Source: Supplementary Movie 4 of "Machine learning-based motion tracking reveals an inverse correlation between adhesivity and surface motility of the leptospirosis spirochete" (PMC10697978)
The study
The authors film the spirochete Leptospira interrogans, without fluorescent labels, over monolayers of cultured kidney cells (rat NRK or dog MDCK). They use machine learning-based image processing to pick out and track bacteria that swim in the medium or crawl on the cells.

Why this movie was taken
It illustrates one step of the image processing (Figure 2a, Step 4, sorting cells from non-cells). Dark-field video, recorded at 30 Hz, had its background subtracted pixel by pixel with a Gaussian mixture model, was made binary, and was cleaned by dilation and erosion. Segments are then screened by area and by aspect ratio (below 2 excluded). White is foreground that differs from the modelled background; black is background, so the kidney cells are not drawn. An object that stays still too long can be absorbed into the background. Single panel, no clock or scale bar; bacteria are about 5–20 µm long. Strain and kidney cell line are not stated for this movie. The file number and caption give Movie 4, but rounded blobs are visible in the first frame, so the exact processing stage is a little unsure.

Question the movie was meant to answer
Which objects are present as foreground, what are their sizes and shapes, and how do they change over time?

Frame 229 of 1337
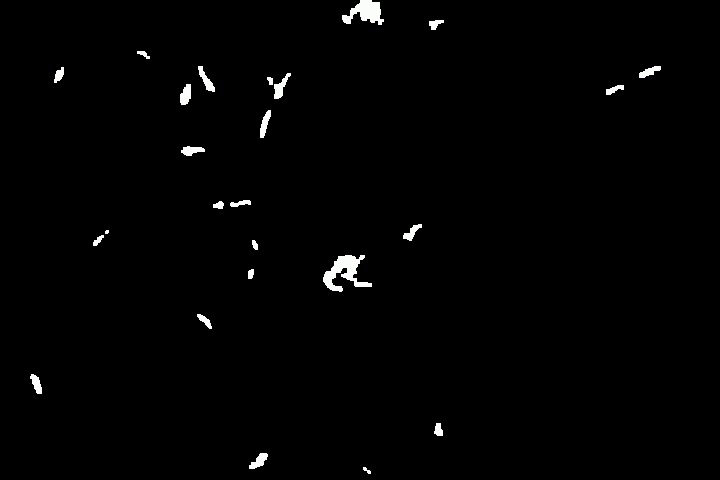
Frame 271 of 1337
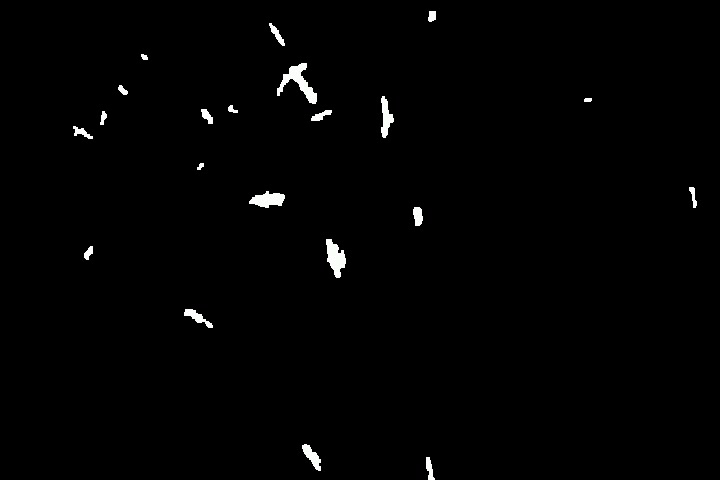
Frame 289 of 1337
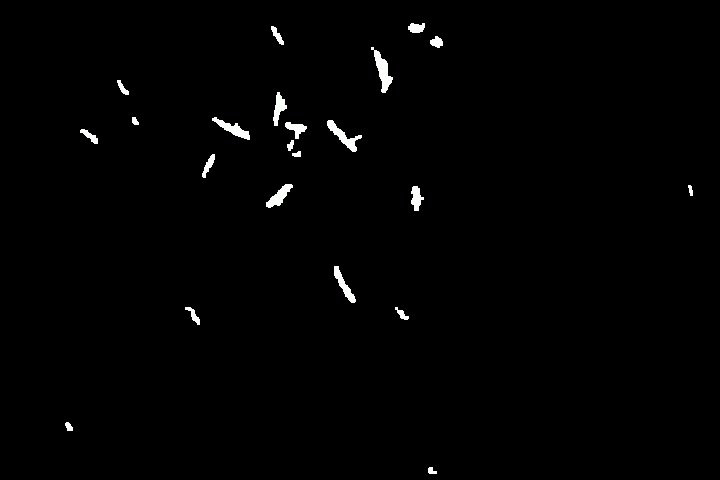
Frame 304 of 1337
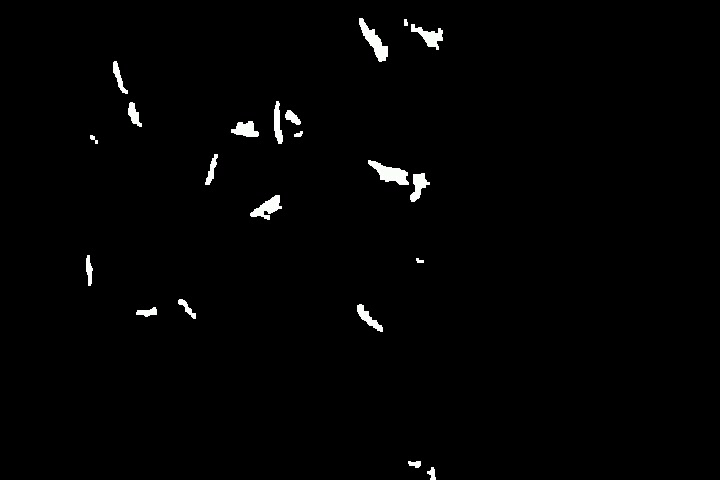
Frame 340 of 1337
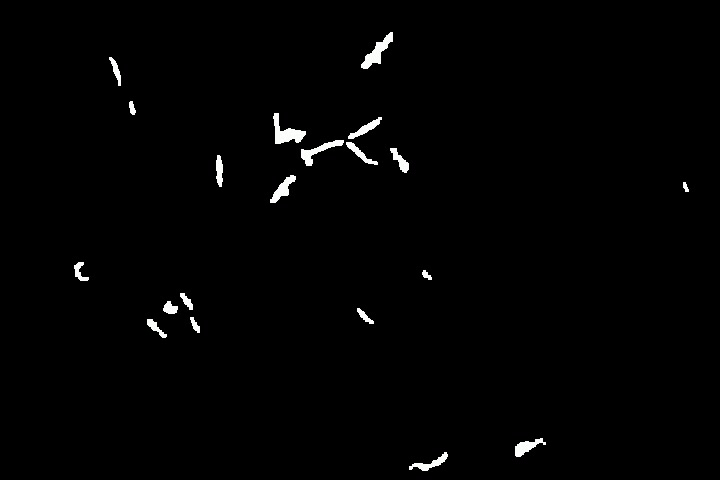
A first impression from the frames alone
Some bacteria alternate repeatedly between two neighbouring positions. Earlier notes, with identity followed in the unprocessed recording, describe a bacterium near the top that rests for seconds, slides about one length or less along its axis, holds, and returns, several times between about 7 and 31 s. Another rested for about ten seconds and then did the same. The sampled frames show matching slender rods reappearing in this small area (for example frames 519–547, 595–718 and 882–938). Frequent reversal of crawling leptospires on kidney cells is known, but long rests joined by quick steps between nearly the same places look more like a two-state grip and release cycle than continuous back-and-forth crawling. Sampling of a small host patch is only a guess.

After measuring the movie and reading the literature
Bacterium shuttles end to end through one point
Over kidney cells, the two Leptospira bacteria that were tracked (2 of 2, hand-picked from one field) repeatedly moved about one body length and stopped, usually with one tip near the same spot while the rest of the body swung, as if threaded through one fixed contact.

What cannot be tested comes first. All five movies are stages of one recording, so there is no second field, bare glass or mutant, and the anchor is not visible. The cause of the behaviour is therefore untested, and the claim covers two cells picked because they shuttled.

The behaviour itself is real. I followed it in the unprocessed Movie 1, because the masks lose a resting cell after several seconds. Cell 1, near the top, can be traced without a break for 43.6 s. It rests, crosses about one body length in roughly half a second, rests, and comes back: ten rests, with seven of seven rest-to-rest steps of 46.5-49.6 px, about 9.5 um. Complete rests average 2.0 s and crossings about 19 um/s.

It does not shuttle between two fixed whole-cell positions. The body angle varied by more than 80 degrees and the far tip scattered 17-20 px, while the near tip scattered about 2 px in each state. It looks threaded through a point: it slides until a tip arrives, waits, swings, and slides back. A second cell to the right did the same, its near tip scattering 0.5-1.1 px against 4-8 px for the far tip. In all, 18 of 20 rests in 2 of 2 cells have a tip close to the common point.

Several results limit this. Two of cell 2's rests are partway along its body, and one excursion of cell 1 turned back early. Cell 1's tip positions in the two states lie 5-10 px apart, depending on the assumed length, so the common point is good only to about 1-2 um. Random reversals with variable run lengths never reproduced the data, but reversals with the observed near-constant lengths are not excluded (P 0.19-0.20 on the axis, 0.02-0.05 radially). Swing about the near tip is the better evidence.

Whether the contact is an adhesive bond that slides along the outer membrane or an opening at the cell layer cannot be told.

The paper reports confined crawling and a bond model but, in what I read, not this pattern. A reviewer circled another leptospire in this recording for a constrained path. The nearest known result is Borrelia tethered to a platelet, which runs end to end in 0.55 s, waits 1.7 s, and was explained by mobile receptors. Leptospira reverses often on kidney cells and when one end is in agar. What is left as new is the same motion in Leptospira over kidney cells, with the swing about a near tip: a new case of a known kind, in two cells.

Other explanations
1. Grip and release at two sites (first reader), about 8%. For: cell 1's two near-tip positions are 5-10 px apart, so two anchors about 1-2 um apart are not strictly excluded. Against: far tip and angle vary widely, so there are no two whole-cell positions.
2. Reversals with no anchor, about 12%. For: with the cell's own regular run lengths resampled or permuted, P=0.20 and 0.19 on the axis and 0.05 and 0.02 radially. Against: variable run lengths (30% variation or exponential) gave 0 matches in 3,000 simulations each, and near-tip scatter is far below far-tip scatter.
3. A physical opening, pocket or cell junction in place of an adhesive bond, about 30%. For: reviewer 3's suggestion that confined paths lie under or inside host cells. Against: wide swing of the free part. No test here separates it from a bond.
4. Identity swap, drift or mask artefact, under 1%: continuous raw trace, drift at most 0.1 px. The masks do lose the cell in long rests (about zero area at 33-43 s), as the authors' note explains.

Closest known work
PMC2237901 (opened and read in full), the nearest: Borrelia burgdorferi tethered to a platelet crosses it from end to end, stops short at each end and waits. Crossing 0.55 s, waiting 1.71 s, about 27 um/s, 28 crossings; explained by movable ligand-receptor complexes. Same: geometry, crossing time (0.53 s here) and waits (2.0 s in cell 1). Left as new: the genus, the kidney-cell setting with an unseen contact, the swing about the near tip, and pauses partway.
PMC7419657 (passages read): Leptospira on kidney cells reversing often with limited migration; no pivot or body-length step in those passages.
PMC7434897 (passages read): Leptospira reverses more when one end is inserted in agar.
PMC8837006 (passages read): review; cites Charon 1981 (not opened) for beads moving along the Leptospira surface and mobile adhesive components in crawling.

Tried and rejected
Whole-cell return to two fixed positions: rejected (centres scatter 9-10 px). Movie 4 masks as evidence: rejected, they vanish in long rests.
Measurements against my reading: (a) null with near-constant run lengths not excluded on the axis (P=0.19-0.20) and marginal radially (0.02-0.05), with the aborted excursion or the most outlying turn allowed to be dropped; before dropping, bootstrap P=0.18. (b) Common point misses cell 1 by 5.2 px rms at L=39, 3.3 px at L=44; fitted length is an assumption. (c) Near-tip positions of the two states in cell 1 are 5-10 px apart. (d) 2 of 10 rests in cell 2 are mid-body, and 4 of its moves are partial; it also shifts by about 6 px at 38.6-39.5 s. (e) The aborted excursion of cell 1 turned back after about 32 px, not at a tip. (f) Largest leave-one-out error of the circle is 2.0 px. (g) In cell 2's lower-left state the near/far contrast is smaller (1.1 against 4.1 px).
The reviewer's cell was viewed at 30-42 s, not tracked and not counted.

